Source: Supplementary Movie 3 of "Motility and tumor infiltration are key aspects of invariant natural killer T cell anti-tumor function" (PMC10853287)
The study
The authors use two-photon intravital imaging in living, anaesthetised mice to follow invariant natural killer T (iNKT) cells in and around subcutaneous tumours, and test what influences their behaviour there.

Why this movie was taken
It examines transferred iNKT cells in an older tumour (about 5 weeks; the frames say "Imaging: Day 32"), alongside separate movies of 10-day tumours. The host is a wild-type mouse carrying an MC38 tumour. MC38 tumour cells express mCherry (red); the iNKT cells, expanded outside the body and then transferred, express GFP (green). Two panels: left, tumour periphery; right, inside the tumour. Imaging is through a dorsal window chamber with a 25x water objective. Scale bar 20 µm. The printed clock (h:mm:ss) runs from 0:00:00 to 0:19:05.4 over 300 frames, about 3.8 s per frame if evenly spaced; the methods state 2.5 s. Other structures are not labelled.

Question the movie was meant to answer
How do transferred iNKT cells move at the periphery and inside an MC38 tumour of this age?

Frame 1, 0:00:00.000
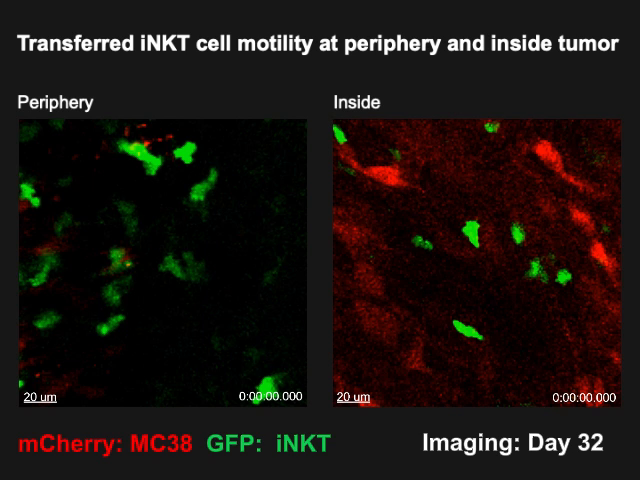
The system is an iNKT cell population meeting an established tumour. iNKT cells are innate-like T cells whose semi-invariant receptor recognises lipids presented by CD1d; once activated, they release cytokines quickly and can kill. In other tissues, T cells search by amoeboid crawling: actin pushes the front forward while myosin contracts the rear, and strong antigen recognition or adhesion can slow or stop them. The movie asks whether transferred iNKT cells crawl or linger at the edge and inside an approximately five-week MC38 tumour.

The GFP-positive iNKT cells have reached both sites. At the periphery, roughly a dozen or more lie in tissue with only sparse mCherry, and many are elongated or lobed, about 15–25 µm long; the dimmer ones probably sit partly out of the focal plane. At least two overlap mCherry material, a long one on a cluster of fragments and one in the column on a small streak, which could mean contact, uptake of tumour debris, or simply stacking in depth. Inside, fewer and generally more compact iNKT cells, plus one spindle-shaped cell, occupy an mCherry-poor gap between elongated MC38 cells and diffuse tumour signal. That gap probably holds unlabelled stroma, vessels or host cells. Most of these iNKT cells are not visibly touching bright tumour cells. Elongation suggests polarity, but shape alone cannot establish migration.

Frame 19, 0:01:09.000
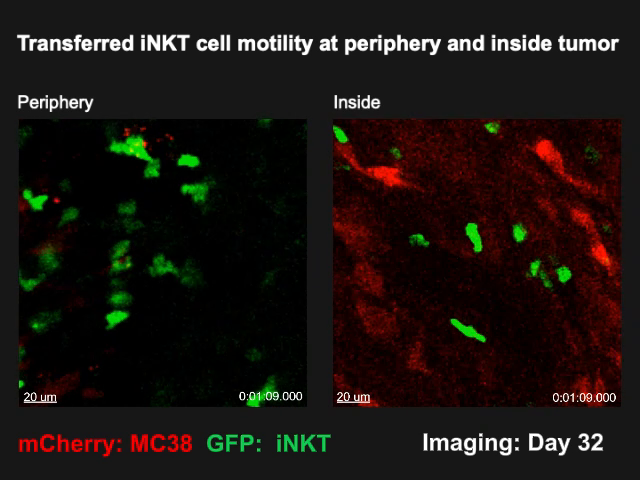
Over this first minute the peripheral iNKT cells are active, reshaping and creeping, while those inside mostly reshape in place. At the periphery, one cell withdraws a long arm and gathers into a lobed body, and its three-lobed neighbour compacts and shifts about 6 µm. Another cell, at the lower end of the column, shortens from a rod into a brighter, compact body. Neighbours shift in different directions, so tissue drift alone cannot explain this. Probably actin-driven protrusion alternates with myosin-driven retraction, though small depth shifts could also alter shape and brightness.

Inside, the spindle-shaped cell lengthens from about 22 to 26 µm with almost no displacement, and the central cell becomes smoother and longer while shifting about 3 µm beside stationary MC38 cells. Their cytoskeleton is active without much net travel; adhesion, confinement or weak chemotactic drive could be responsible. The long GFP-positive body near the mCherry fragments at the periphery now appears nearly divided in two, so it may be two touching cells.

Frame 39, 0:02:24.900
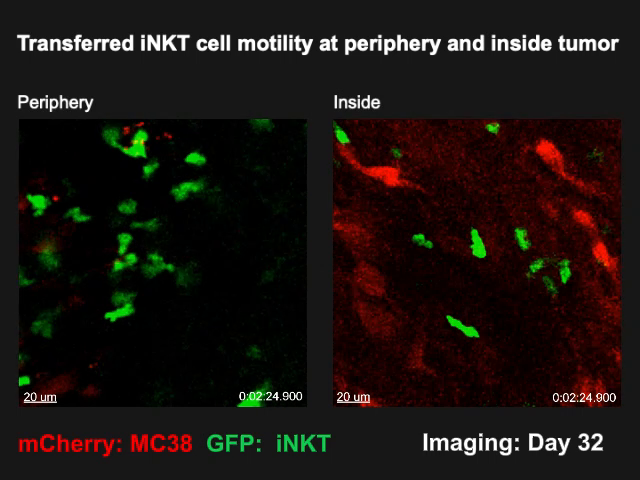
Inside the tumour, some iNKT cells now turn shape change into slow crawling. The spindle cell advances about 3 µm at one end and withdraws slightly more at the other, shortening to about 24 µm. The central cell shifts about 5 µm in nearly the opposite direction and broadens at its leading end. MC38 cells stay put, so drift cannot explain both movements. The earlier "reshape in place" impression therefore needs softening: these cells can travel, at roughly 3–4 µm/min. A rounder cell in the group nearest the MC38 cells also becomes narrow and lobed.

At the periphery, several iNKT cells move about 4–5 µm, and a dim one extends across the column. The large GFP body resolves into three: a bright cell that keeps overlapping the mCherry fragments, a rounded dim cell that comes away below it, and another dim cell that pulls off to the other side, trailing a fine strand. Three cells parting is more likely than one dividing. The bright cell's persistent overlap suggests attachment or uptake, but depth stacking remains possible. Opposing directions suggest local searching, probably by actin-driven protrusion and rear contraction, without an evident shared chemotactic direction.

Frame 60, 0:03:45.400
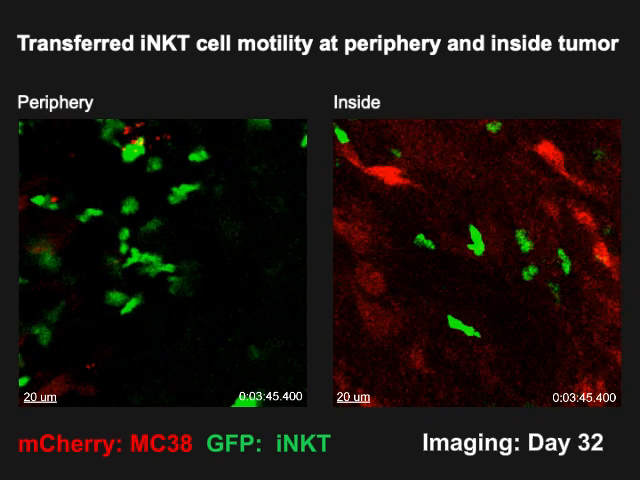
The iNKT cells keep searching locally, mostly moving in bursts rather than steadily; effector T cells in inflamed lung also alternate fast and confined movement (PMC5647329). At the periphery, one pushes out a front bulb, pulls its rear after it and advances about 7 µm (roughly 5–6 µm/min). In the column, a cell narrows into two beads, perhaps squeezing through a matrix gap, while the cell below spreads sideways until it meets or overlaps its neighbour.

Near tumour material, a three-lobed iNKT cell stretches to meet a nearly stationary mCherry fragment, suggesting that it probes the debris, though depth overlap remains possible. The iNKT cell already overlapping fragments rounds up but stays there; the strand linking it to a dimmer neighbour thins but has not yet gone, probably a retracting tail or membrane tether.

Inside, one iNKT cell near the MC38 cells shifts about 6 µm and an arc-shaped neighbour compacts, yet the spindle cell nearly stalls and the central cell mainly forks, so their earlier crawling was brief. The exception is a dim iNKT cell that keeps crawling out of the group near the MC38 cells: it moves about 4 µm here and 10 µm since the start, always in the same direction. Adhesion or confinement may pause some cells, then, without stopping all of them.

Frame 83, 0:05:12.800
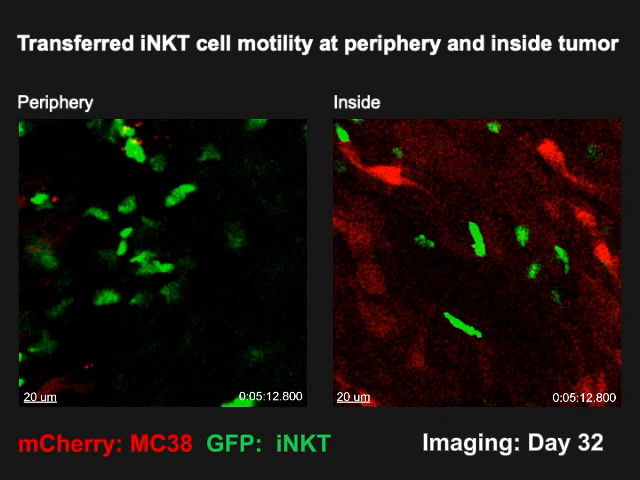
Several iNKT cells at the periphery shift and change brightness together, so movement and a change in imaging depth become hard to separate. Two cells move about 3–6 µm sideways while dimming, and a faint cell appears in the emptier tissue beside the column. They may be crawling through depth, but several stationary mCherry patches also fade, so the imaging plane itself is probably creeping through the tissue. Two touching cells below the column also part, one edging away while the other shrinks and dims.

At the mCherry fragments, the strand between the bright iNKT cell and its dimmer neighbour lets go and shortens, a retracting tail or tether. The bright cell elongates without leaving, and the neighbour then spreads back to overlap a fragment, so their parting was not lasting. The iNKT cell that had reached another fragment draws its body back, which fits brief probing. The beaded form in the column stays put for nearly 90 seconds, weakening the idea of squeezing through a gap; it may be two cells.

Inside, where the focus is steady, the central cell resorbs its fork into a smooth rod, and the spindle cell extends one end to reach about 28 µm while the other stays fixed, suggesting an anchored or confined cell still protruding by actin. The dim cell leaving the group goes another 4 µm on the same course.

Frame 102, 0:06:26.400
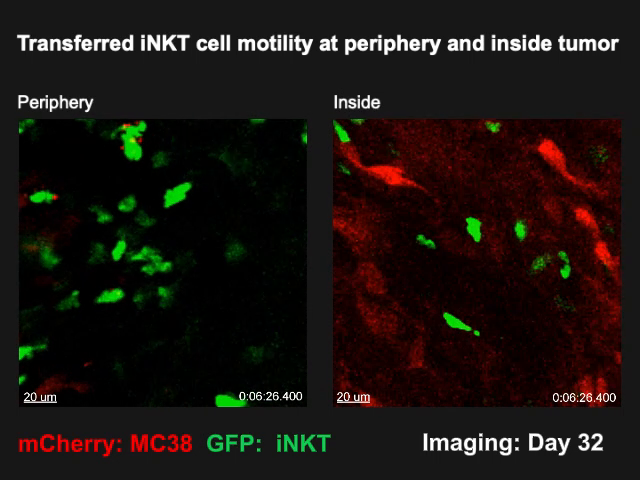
Contraction dominates this interval, and inside the tumour it carries a cell along. The central cell draws its lower end up by about 8 µm while its upper end creeps forward 2–3 µm, so it shortens from about 24 to 17 µm, broadens and shifts about 6–7 µm (5–6 µm/min), back the way it came earlier. That is rear retraction behind a slow front, not shortening in place. One cell near the MC38 cells also moves about 5 µm, and the dim cell that left their group has now gone about 20 µm since the start.

The spindle cell gathers into a wedge, leaving a small GFP-positive bead a few microns behind. The bead was first a knob on its narrowing end, so it is probably the tip of a retracting tail, still joined by a strand too thin to see, or a shed fragment. The MC38 cells stay put.

At the periphery, the beaded cell's upper bead progressively shrinks while the lower one swells, until one compact body remains. That favours a single cell, correcting the two-cell suggestion; myosin-driven contraction probably pushes cytoplasm through the neck. The iNKT cell that drew back from an mCherry fragment reaches it again and remains touching or overlapping it for about 50 seconds, so its probing is repeated rather than one brief contact.

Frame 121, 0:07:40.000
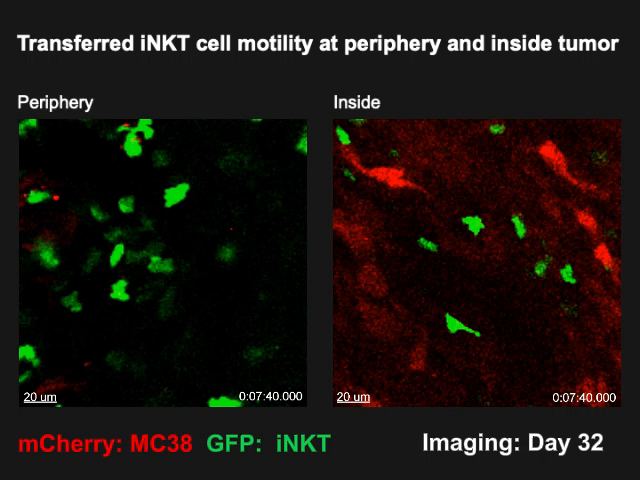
The iNKT cells now steer as well as crawl. At the periphery, the cell at the bottom of the column pushes a new lobe out from its side, passes through a many-lobed stage, then pulls in its old end. Its long axis swings nearly a right angle and its body shifts about 6 µm (roughly 5 µm/min). Probably a new actin-rich front outcompetes the old one.

Nearby, the iNKT cell that had been touching an mCherry fragment pulls back, leaving the fragment in place, so this encounter again looks like reversible probing rather than uptake. The bright cell at the fragment cluster stays there while the neighbour pressed against it opens and curls its arms; the fragments themselves dim, so the plane is probably still creeping past them.

Inside, a thin strand becomes visible between the spindle cell and its bead, which has barely moved. That argues against the shed fragment suggested earlier; an adherent tail tip could be holding the cell. The central cell broadens into lobes and keeps moving in its new direction by about 4 µm, and an arc-shaped neighbour near the MC38 cells compacts as it shifts about 5 µm.

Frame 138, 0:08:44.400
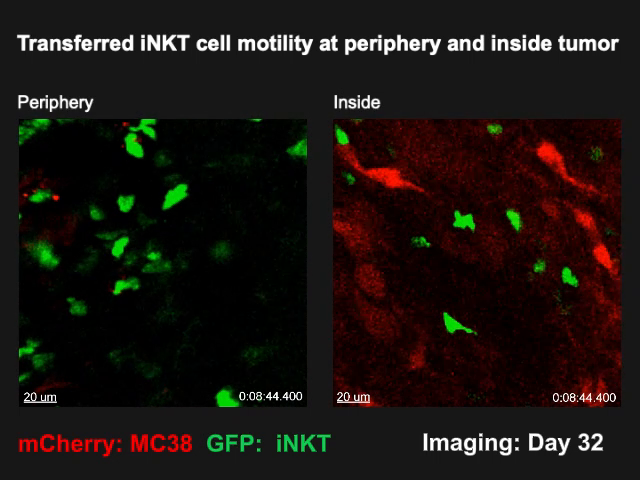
The central iNKT cell inside the tumour keeps crawling: it changes from a broad, lobed form to a four-pointed one and shifts another 5–6 µm (about 5 µm/min), turning partly sideways. It has now moved for nearly four minutes, so interior bursts can last. Its brighter neighbour shifts about 5 µm in a similar direction, but one cell near the MC38 cells moves slightly the other way and the MC38 cells barely move, so drift cannot explain it. Several competing actin-rich protrusions probably form before one dominates. The spindle cell's bead now blends into a tapered tail, further evidence that it was never shed, yet the cell barely advances.

At the periphery, the cell at the bottom of the column turns again, extending sideways and drawing in its upright end. mCherry specks become visible along its trailing edge; it may be touching, carrying or simply uncovering debris, or the specks may be coming into focus. To one side of it, a lobed cell narrows into two beads, then rounds up about 3–4 µm away, repeating the earlier neck-and-contraction sequence and suggesting a common crawling mode here.

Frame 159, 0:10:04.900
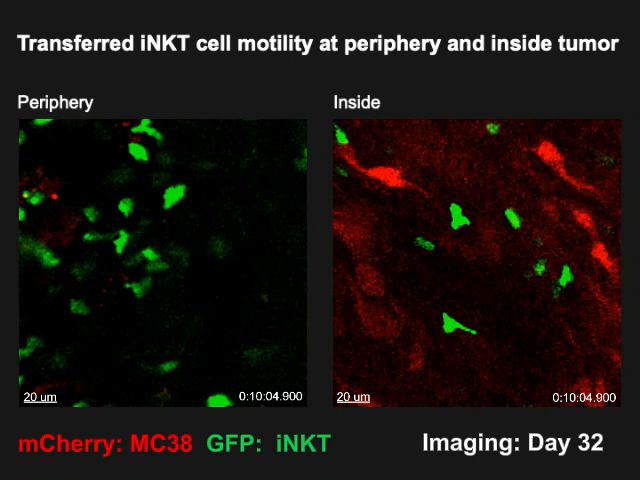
The iNKT cell at the bottom of the peripheral column completes its turn and crawls away from the mCherry specks, shifting about 8 µm (roughly 6 µm/min). It draws in the arm nearest them and the specks largely stay behind, favouring contact or passing over debris rather than the carriage suggested earlier. It also dims, probably changing depth. Above it, a rod-shaped iNKT cell forks while a faint neighbour sharpens and reaches toward it until they touch or overlap; this could be contact or one cell stacked over another.

At the fragment cluster, the bright iNKT cell shifts clear and no longer overlaps the fragments, which are also dimming. It carries no visible mCherry, so its long overlap ends without evidence of uptake. The cell that had twice probed a single fragment behaves differently: at its opposite end a bright spot where GFP and mCherry coincide appears in the last 20–25 s. Uptake is possible there, though depth overlap could look the same.

Inside, the central cell absorbs several points into a two-lobed body and shifts about 3–4 µm, consistent with one front winning out. The spindle cell's tail thins again around a fixed, knobbed tip while its body barely moves, strengthening the case for tethering by an adherent tail. MC38 cells remain stationary.

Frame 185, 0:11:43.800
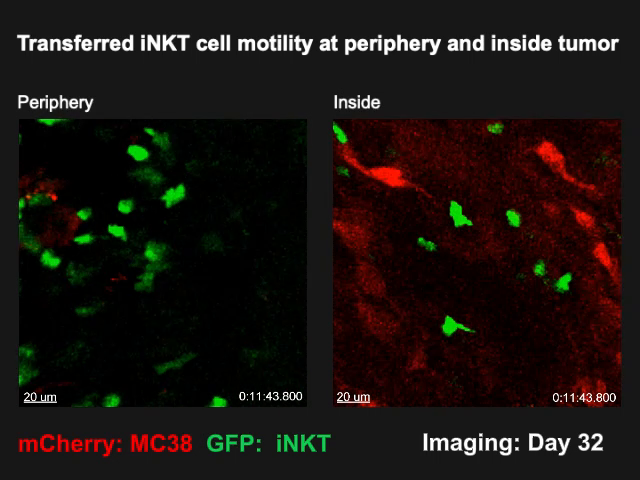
The imaging plane at the periphery creeps into a different layer, revealing tumour material with iNKT cells already beside it, while the cells inside make little headway. A rounded, roughly 28 µm mCherry-positive body with a dimmer centre grows clearer in place, as other fixed mCherry patches at the same site fade, so it is coming into focus rather than arriving. It is probably an MC38 cell or a host cell that has taken up tumour debris. The iNKT cell below it was there before as a diffuse form and has only sharpened. One cell does move, about 4 µm to the body's edge: it is the earlier front-bulb crawler, which has turned back. These cells are neighbours of the body; nothing yet shows that it attracts them.

The forked cell and the neighbour that reached toward it separate within about 35 s, and both compact, so any contact was brief. At the single-fragment cell, the coincident spot loses GFP while mCherry remains, weakening the uptake suggested earlier. Below, two dim cells stretch into rods, one reaching about 25 µm.

Inside, the central cell nearly stalls and the spindle cell's tail shortens only slightly, so its tip still seems held. One cell near the MC38 cells shifts about 4 µm as it becomes more compact, another isolated local move.

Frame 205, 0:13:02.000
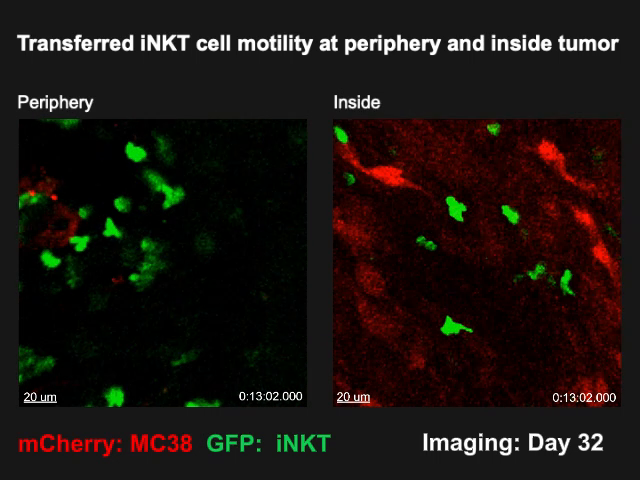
The iNKT cells at the periphery keep probing each other and tumour material with new protrusions. A dim cell reaches toward its bright neighbour while that neighbour forks, and they join into one continuous shape about 30 µm long. Contact is likely, since both change shape as they meet, but overlap in depth remains possible. Beside the large mCherry-positive body, a rod-shaped iNKT cell grows a second arm and becomes Y-shaped without leaving, while a nearby cell turns three-pointed and shifts about 4 µm. This supports local lingering, though not attraction. The mCherry body's dark centre is now sharper, giving a ring that could be cytoplasm around a nucleus or vacuole. Lower in the column, a cell's edge brightens and advances about 4 µm toward the mCherry specks; its comb-like outline may be motion during scanning.

Inside, the central cell draws in its lower arm and shifts about 4 µm, so its stall was temporary. The spindle cell's tail thickens while its tip stays nearly fixed. Faint GFP appears beside one cell near the MC38 cells, either protrusions or another cell entering focus.

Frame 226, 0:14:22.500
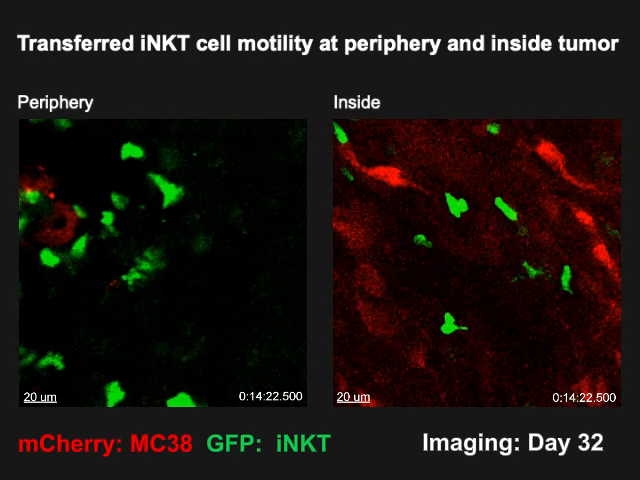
The peripheral iNKT cells keep probing tumour material without committing to it. The lower column cell extends a tapered arm, reaches or overlaps the mCherry specks within about 25 s, stays roughly 45 s, then pulls back with a knobbly tip, leaving the specks behind: another brief contact.

Around the large mCherry-positive body, the Y-shaped iNKT cell pulls in its arms and stretches into a wedge beside it, one neighbour lies closer along its rim, and a compact bright cell barely moves. The three-pointed cell, however, shifts about 5 µm and becomes lobed, so lingering is not uniform. The body's ring thickens and brightens, probably as it comes into focus, and it shows no blebbing or break-up, so there is no visible sign of killing. The joined pair shortens to a roughly 24 µm, evenly bright wedge, but it still covers about one and a half times the bright cell's earlier area, so two closely apposed or stacked cells remain more likely than one.

Inside, the iNKT cell beside the central one elongates to about 18 µm and shifts about 4 µm. The spindle cell gathers into three lobes on a thin tail, with little displacement, still consistent with tethering.

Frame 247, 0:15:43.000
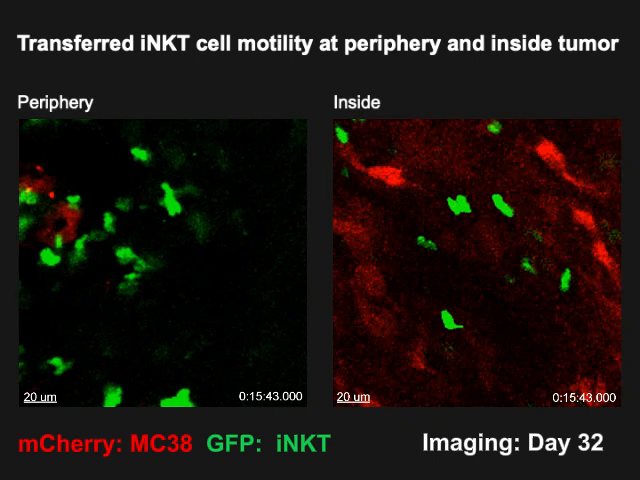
The iNKT cells around the large mCherry-positive body renew their probing instead of leaving it. Next to the compact bright cell, a GFP finger about 8 µm long brightens over the last 30 s and overlaps the body's rim; it is probably an actin-driven protrusion, though another cell entering focus could look the same. The rim neighbour brightens and shifts about 7 µm along the edge, while the body keeps its dark centre and shows no break-up. At the fragments, GFP and mCherry coincide again for at least 40 s, so uptake remains open despite the earlier loss of overlap.

The lower column cell leaves the specks behind, and a bright lobe forms on another side. This may be a new front or a second, overlapping cell.

Inside, the central cell becomes four-lobed with little travel. The spindle cell merges its lobes into a smooth wedge, but its tail tip shifts only about 2 µm, again fitting a tether.

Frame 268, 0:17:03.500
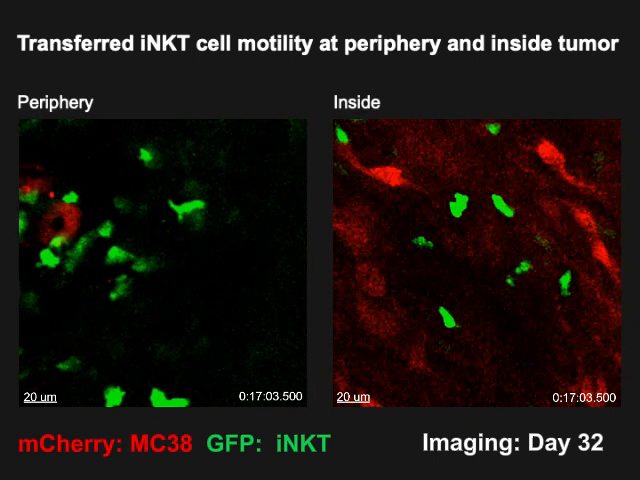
An iNKT cell at the periphery, clear of tumour material, makes one of the fastest moves so far, while cells around the large mCherry-positive body hold their positions. This upright, bright cell pushes out a side front, draws its old end into a thin forked tail, swings nearly a right angle and shifts about 11 µm (roughly 8 µm/min). Probably a new actin-rich front wins and the rear detaches late.

At the body's rim, the GFP finger broadens into a cap that overlaps it throughout, favouring sustained contact over a brief probe, though depth stacking remains possible; the body stays intact. At the fragments, GFP–mCherry coincidence fades again, weakening uptake. The bright lobe beside the lower column cell separates within about half a minute and persists as its own compact body, so it was a second iNKT cell, overlapping before, rather than a new front. The lower cell contracts and shifts about 6 µm toward the specks again.

Inside, the central cell resorbs its four lobes without travelling. The spindle cell's tail shortens to a stub with little body movement, so its tether may be loosening.

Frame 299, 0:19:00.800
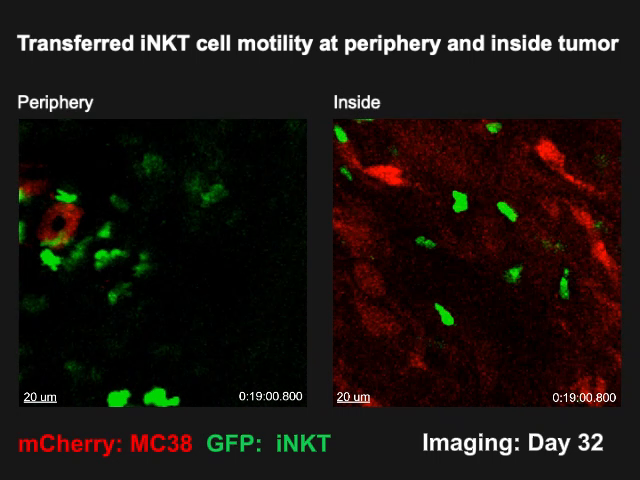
The fast iNKT cell at the periphery keeps going: it draws its forked tail into a smooth cone, then shifts roughly 15 µm (about 8 µm/min) while dissolving into a dim, diffuse form. Its neighbour fades too as the large mCherry-positive body still brightens, so a creeping focal plane is the likelier cause, though crawling through depth remains possible. At that body, the cap persists on the rim and another cell flattens along it, yet the dark centre and outline stay intact: sustained contact is likely, but killing is not visible. Nearby, the bright iNKT cell that separated earlier stretches into a chain of lobes and shifts about 6 µm toward the body.

Inside, two GFP beads merge into one star-shaped body within about a minute. The smaller had lain apart for several minutes, so this may be two cells meeting as well as one pulling its cytoplasm together. One iNKT cell beside the central cell shifts about 5 µm, now back the way it came. The spindle cell absorbs its tail stub but moves only about 2 µm, so the tethering I favoured may not fully explain its slowness; confinement or weak drive remain possible.

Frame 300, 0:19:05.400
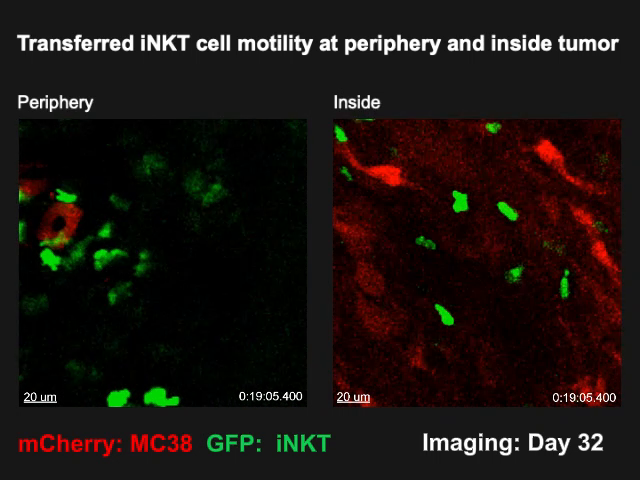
Neither iNKT population visibly changes in these last five seconds. That is expected: even the fastest crawling seen here, about 8 µm/min, would carry a cell only some 0.6 µm. Inside, the central cell keeps its lobes and the spindle cell its tapered wedge. At the periphery, the GFP cap still overlaps the rim of the large mCherry-positive body, which remains intact around its dark centre.

Over 19 minutes, the iNKT cells in both regions stayed active, but mostly crawled in short bursts with turns and pauses. Over half-minute steps, the median speed was about 2.4 µm/min at the periphery and 1.5 µm/min inside, and the largest moves were at the periphery. Interior cells were slow rather than stuck: several ended 15–20 µm from where they began, while others stayed within a few microns. Adhesion, confinement or weak guidance could account for that slowness, and this movie cannot separate them. Some peripheral cells lingered at tumour material, but no killing was visible, and contact and uptake remain unproven because of possible depth overlap. With one field per region and a creeping focal plane at the periphery, the regional difference is only suggestive.

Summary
Transferred iNKT cells crawl by changing shape, probably with actin pushing out fronts and myosin pulling in rears. From 0:00 to 2:25, peripheral cells reshaped and crept while interior cells reshaped and then crawled slowly. Through 10:05, peripheral cells moved in bursts of about 5–6 µm/min, turned sharply and repeatedly touched or overlapped mCherry debris. Inside, the central cell swapped between rod, fork and lobed forms and crawled almost continuously from about 5:13 to 8:44, while the spindle cell drew out a thin tail. The focal plane at the periphery crept through the tissue: fixed mCherry patches faded as a ring-shaped mCherry body became clear from about 11:00. iNKT cells lay around it, at least one there long before, and one or more apparently stayed on its rim to the end, without visible killing. A burst near 8 µm/min came at 15:43–19:01. Over the whole movie, the central, neighbouring and spindle cells inside were displaced about 15–20 µm, roughly 1 µm/min, beside stationary MC38 cells, and a dim cell near the MC38 cells went about 22 µm in the first 7:40. The spindle cell was therefore slow, not fixed as my tether notes implied.

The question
The movie answers this partly. iNKT cells at both sites are motile but crawl intermittently, with pauses and turns. Median half-minute speeds were about 2.4 µm/min at the periphery and 1.5 µm/min inside, and the fastest bursts were peripheral (compare 0:00, 10:04.9 and 19:05.4). Inside, a few cells travel slowly (5:12.8 to 19:05.4), while others, including a dim cell beside the central one, barely leave their place. The interior measure is firmer because the focus is steady and MC38 cells provide fixed landmarks. At the periphery the creeping focal plane makes some cells appear or fade, so identities and speeds there are uncertain. Measured the same way, the study's 10-day field gave about 7 µm/min at the periphery and 2.6 µm/min inside. The edge was faster than the interior in both, and both sites were slower here, but with one field each this cannot establish an effect of region or tumour age.

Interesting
First, three interior travellers end displaced in broadly one direction, and the dim fourth cell goes roughly the opposite way. That argues against one shared attractant gradient; movement both ways along aligned matrix could explain it, as could chance. Confidence is low with four cells. Imaging collagen by second-harmonic signal, tracking many cells and blocking chemokine receptors would test it.

Second, the spindle cell kept a thin, knobbed tail for minutes (10:04.9, 14:22.5) before absorbing it by 19:01. The tail is clear, but slow rear release through adhesion is a guess. Integrin blockade or a myosin reporter, with faster volumetric imaging, could separate adhesion from weak contraction.

Third, iNKT cells lingered around the intact mCherry ring, and GFP coincided intermittently with debris, though the cell on the main fragment cluster left it without visible mCherry. The ring might be an MC38 cell or a debris-laden macrophage. Prolonged overlap is fairly clear; true contact, recognition and uptake are not. Macrophage labelling, calcium and caspase reporters, three-dimensional stacks and CD1d blockade would distinguish these.

